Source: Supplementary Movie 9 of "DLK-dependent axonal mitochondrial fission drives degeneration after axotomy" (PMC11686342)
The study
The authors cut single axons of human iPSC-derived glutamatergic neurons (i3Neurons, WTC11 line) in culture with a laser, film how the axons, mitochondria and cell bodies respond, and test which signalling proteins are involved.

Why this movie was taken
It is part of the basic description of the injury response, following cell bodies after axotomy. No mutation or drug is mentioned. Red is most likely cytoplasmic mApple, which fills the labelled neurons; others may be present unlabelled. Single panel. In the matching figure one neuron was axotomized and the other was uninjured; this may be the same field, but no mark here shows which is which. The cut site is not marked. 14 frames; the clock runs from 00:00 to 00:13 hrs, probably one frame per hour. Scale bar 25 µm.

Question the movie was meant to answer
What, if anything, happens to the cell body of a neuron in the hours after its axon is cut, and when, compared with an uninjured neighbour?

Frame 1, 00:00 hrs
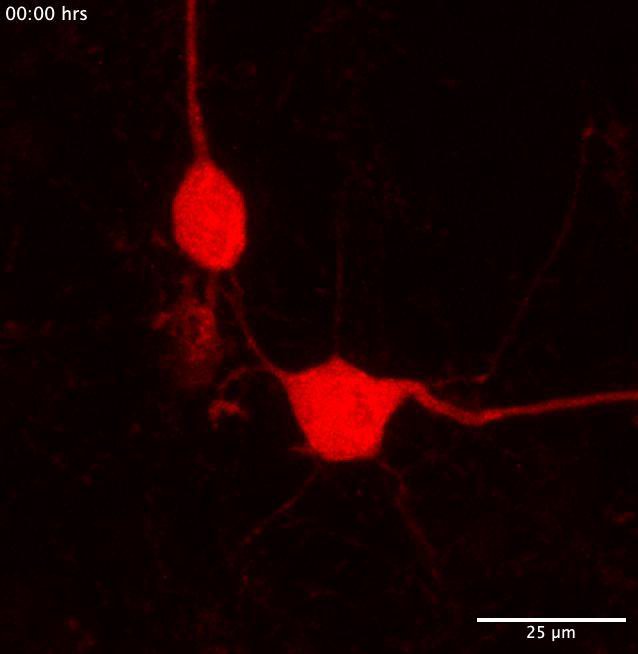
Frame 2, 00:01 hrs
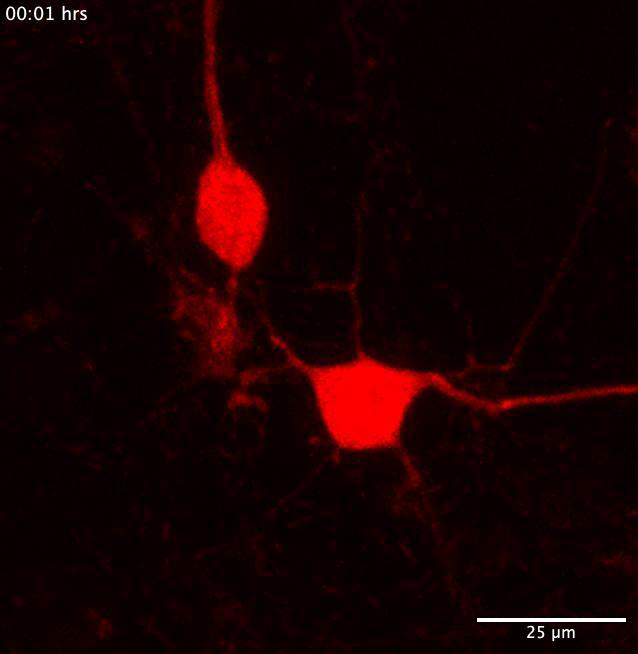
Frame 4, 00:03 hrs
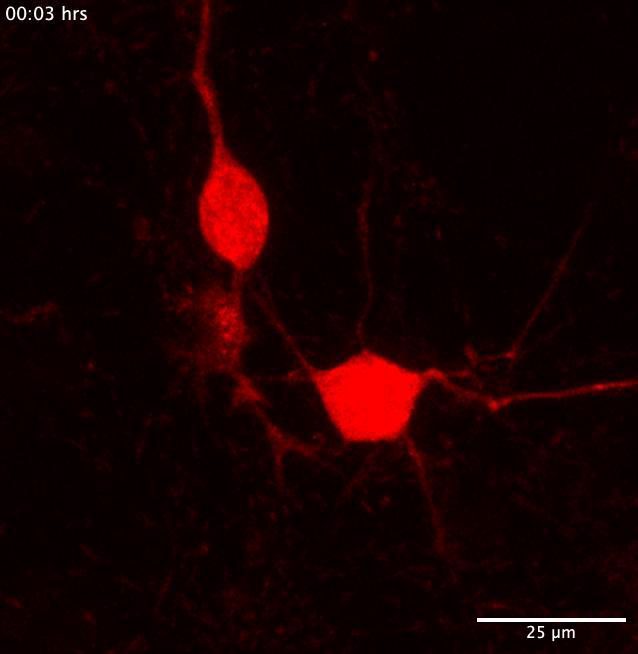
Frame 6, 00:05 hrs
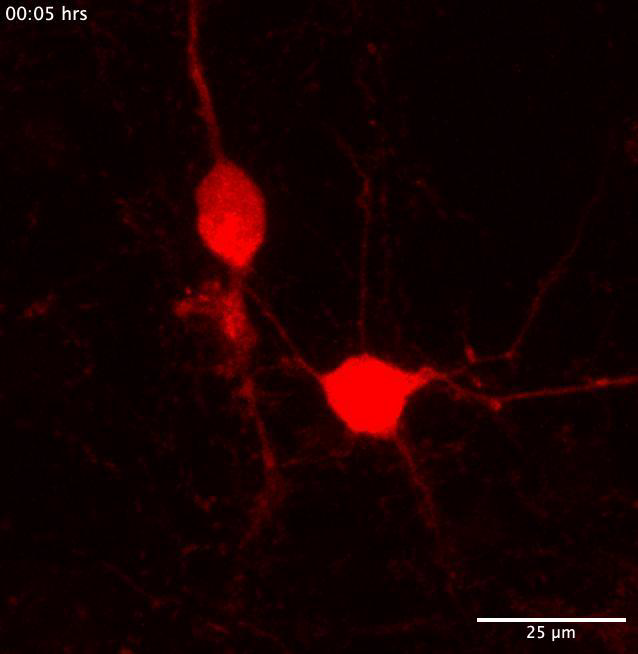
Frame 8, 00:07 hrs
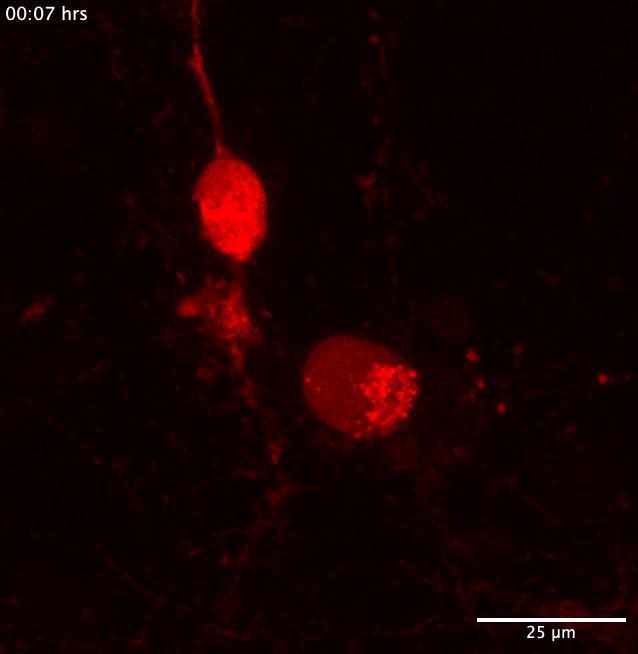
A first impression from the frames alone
One soma dies in two opposite volume phases: hours of contraction, then rapid ballooning and leakage. Seen: the angular soma shrinks and rounds through frames 1-6 while holding its fill. It dims and turns mottled in frame 7, is a dim sphere in frame 8, enlarges in frames 9-10, and shows no soluble signal by frame 12. Known: shrinkage suits apoptosis, whereas swelling with loss of soluble protein suits lytic death or secondary necrosis. Inference: a slow, perhaps still reversible stage comes before a fast commitment step. If this is the cut cell, axotomy causes delayed soma death. The cut cell is unmarked, and one cell of each kind cannot exclude spontaneous death.

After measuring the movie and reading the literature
Cut neuron shrinks, then balloons and leaks
In the one cut neuron filmed, the cell body shrank sharply between two frames about five hours in, then put out a large bubble without mitochondria and lost its soluble contents over the next few frames, while the one uncut neighbour kept its cell body.

This is one cut neuron and one uncut neighbour; no second soma is filmed, and no caspase, membrane-dye or z test exists. Fig. 1n settles which cell was cut: its arrowhead marks the angular one in this same field.

The lytic end is firm. The cut soma's total signal stays within 10% of its start to frame 7, as the neighbour's does (-12%), then drops 30%, 24% and 24% per frame; the neighbour shows no such drop. A smooth dim body appears whose left edge moves about 7 um outward between frames 6 and 10, while the mitochondria in the companion mitoGFP movie stay in place. This is a one-sided bubble without mitochondria, rather than an evenly swelling cell. By frame 11 it has dispersed, leaving a granular cluster that matches the mitochondria.

The contraction is narrower than claimed. By frame 5 the inscribed radius of the cut soma (0.94-0.96) equals the neighbour's (0.93), and area differs by about 4 points. What is specific is one step, frame 5 to 6: area -15 to -19%, inscribed radius -10%, against at most -5% and -1% in the neighbour. The radius test rules out corner retraction as the only cause, but it is a single time point, and the neighbour makes steps of up to -13% late in the movie. Frame 7 already reverses it, at nearly constant total, which suggests dilution; clipping at frame 6 could hide some loss.

Before this step the axon fades and the mitochondria lose two fifths of their area and clump. With BAX, DLK and DRP1 dependence of soma death in the paper, an apoptotic start ending in secondary necrosis is the best reading. It is inferred. Reversibility and commitment are untested.

The source reports death and mitochondrial fragmentation and pictures the ghost twice without comment: in Fig. 1n, this cell, and in Fig. S4e, another cut neuron, a dim sphere with bright granules at 24 h. Three other control examples show only granular remains, compatible with a later stage but not evidence of ballooning. It neither describes nor plots soma size in the passages read. The 12 h panel of Fig. 1n resembles frames 9-10, so absolute times are uncertain.

Ballooning after a BAX and caspase programme is known in other cells (PMC5216131). What remains new is the timed order in one axotomized human neuron. Frames every few minutes with z-stacks, an impermeant dye and a caspase reporter would decide it.

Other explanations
1. Primary lytic death without an apoptotic stage: 20%. For: ballooning and leakage, a single brief contraction. Against: BAX inhibitor protection, mitochondria clump first.
2. The f6 contraction is tilt, height or focus change in that cell, the ballooning being real: 25% (overlaps the other readings). For: one frame, one plane or projection, saturation. Against: inscribed radius also drops 10%, f6 is bright, neighbour steady.
3. Artefact of the whole sequence (focus, laser, display): below 3%. Neighbour and background do not jump at f6-f8.
4. Death unrelated to the cut: 8-10%. Paper: 84% of cut against about 8% (bar read by eye) of uninjured cells dead.
5. Ghost is a swollen nucleus holding mApple: 10%. For: smooth, no mitochondria. Against: 19 x 15 um and growing, to one side, with a separate hole inside the mitochondrial cluster. No nuclear marker.

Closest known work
Nearest opened: PMC5216131. Same: a mitochondrial/BAX apoptotic programme passes into membrane ballooning and lysis through caspase-3-cut DFNA5/GSDME, filmed by time lapse. Differs: macrophages and 293T, drugs or virus, not neurons or axotomy. What is left as new: only the timed order in one axotomized human neuron.
PMC11686342 (opened): source; same cell, death reported and ghost pictured, order not described.
PMC10657445 (opened): swelling activates NINJ1, needed for large-molecule loss in secondary necrosis; MEFs.
PMC8261248 (opened): review, shrinkage in apoptosis and swelling in necrosis.
PMC10329692 (opened): neuronal lines recover from shrinkage and mitochondrial fragmentation, not from cytochrome c release; ethanol, no ballooning.
PMC10477226 (abstract): laser axotomy of human iPSC neurons, tau.
PMC10889762, PMC12697764 (abstracts): gasdermin death in a neuronal line; secondary necrosis without GSDME.

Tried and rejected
Rejected: field-wide focus or bleaching as cause (neighbour steady at f6-f8). Rejected: hours of cell-specific contraction (inscribed radius at f5 equals neighbour's). Rejected: corner retraction as sole cause of the f6 step. Rejected: swelling starting at f9 (it starts at f7). Rejected: even spherical swelling (edge moves 40 px, mitochondria stay). Not settled: leakage before f8, because of clipping. Discarded: unmasked areas at thresholds 20-40, contaminated by processes; unmasked ghost area at f10 varies 376-594 um2 with threshold. No volume computed from area.

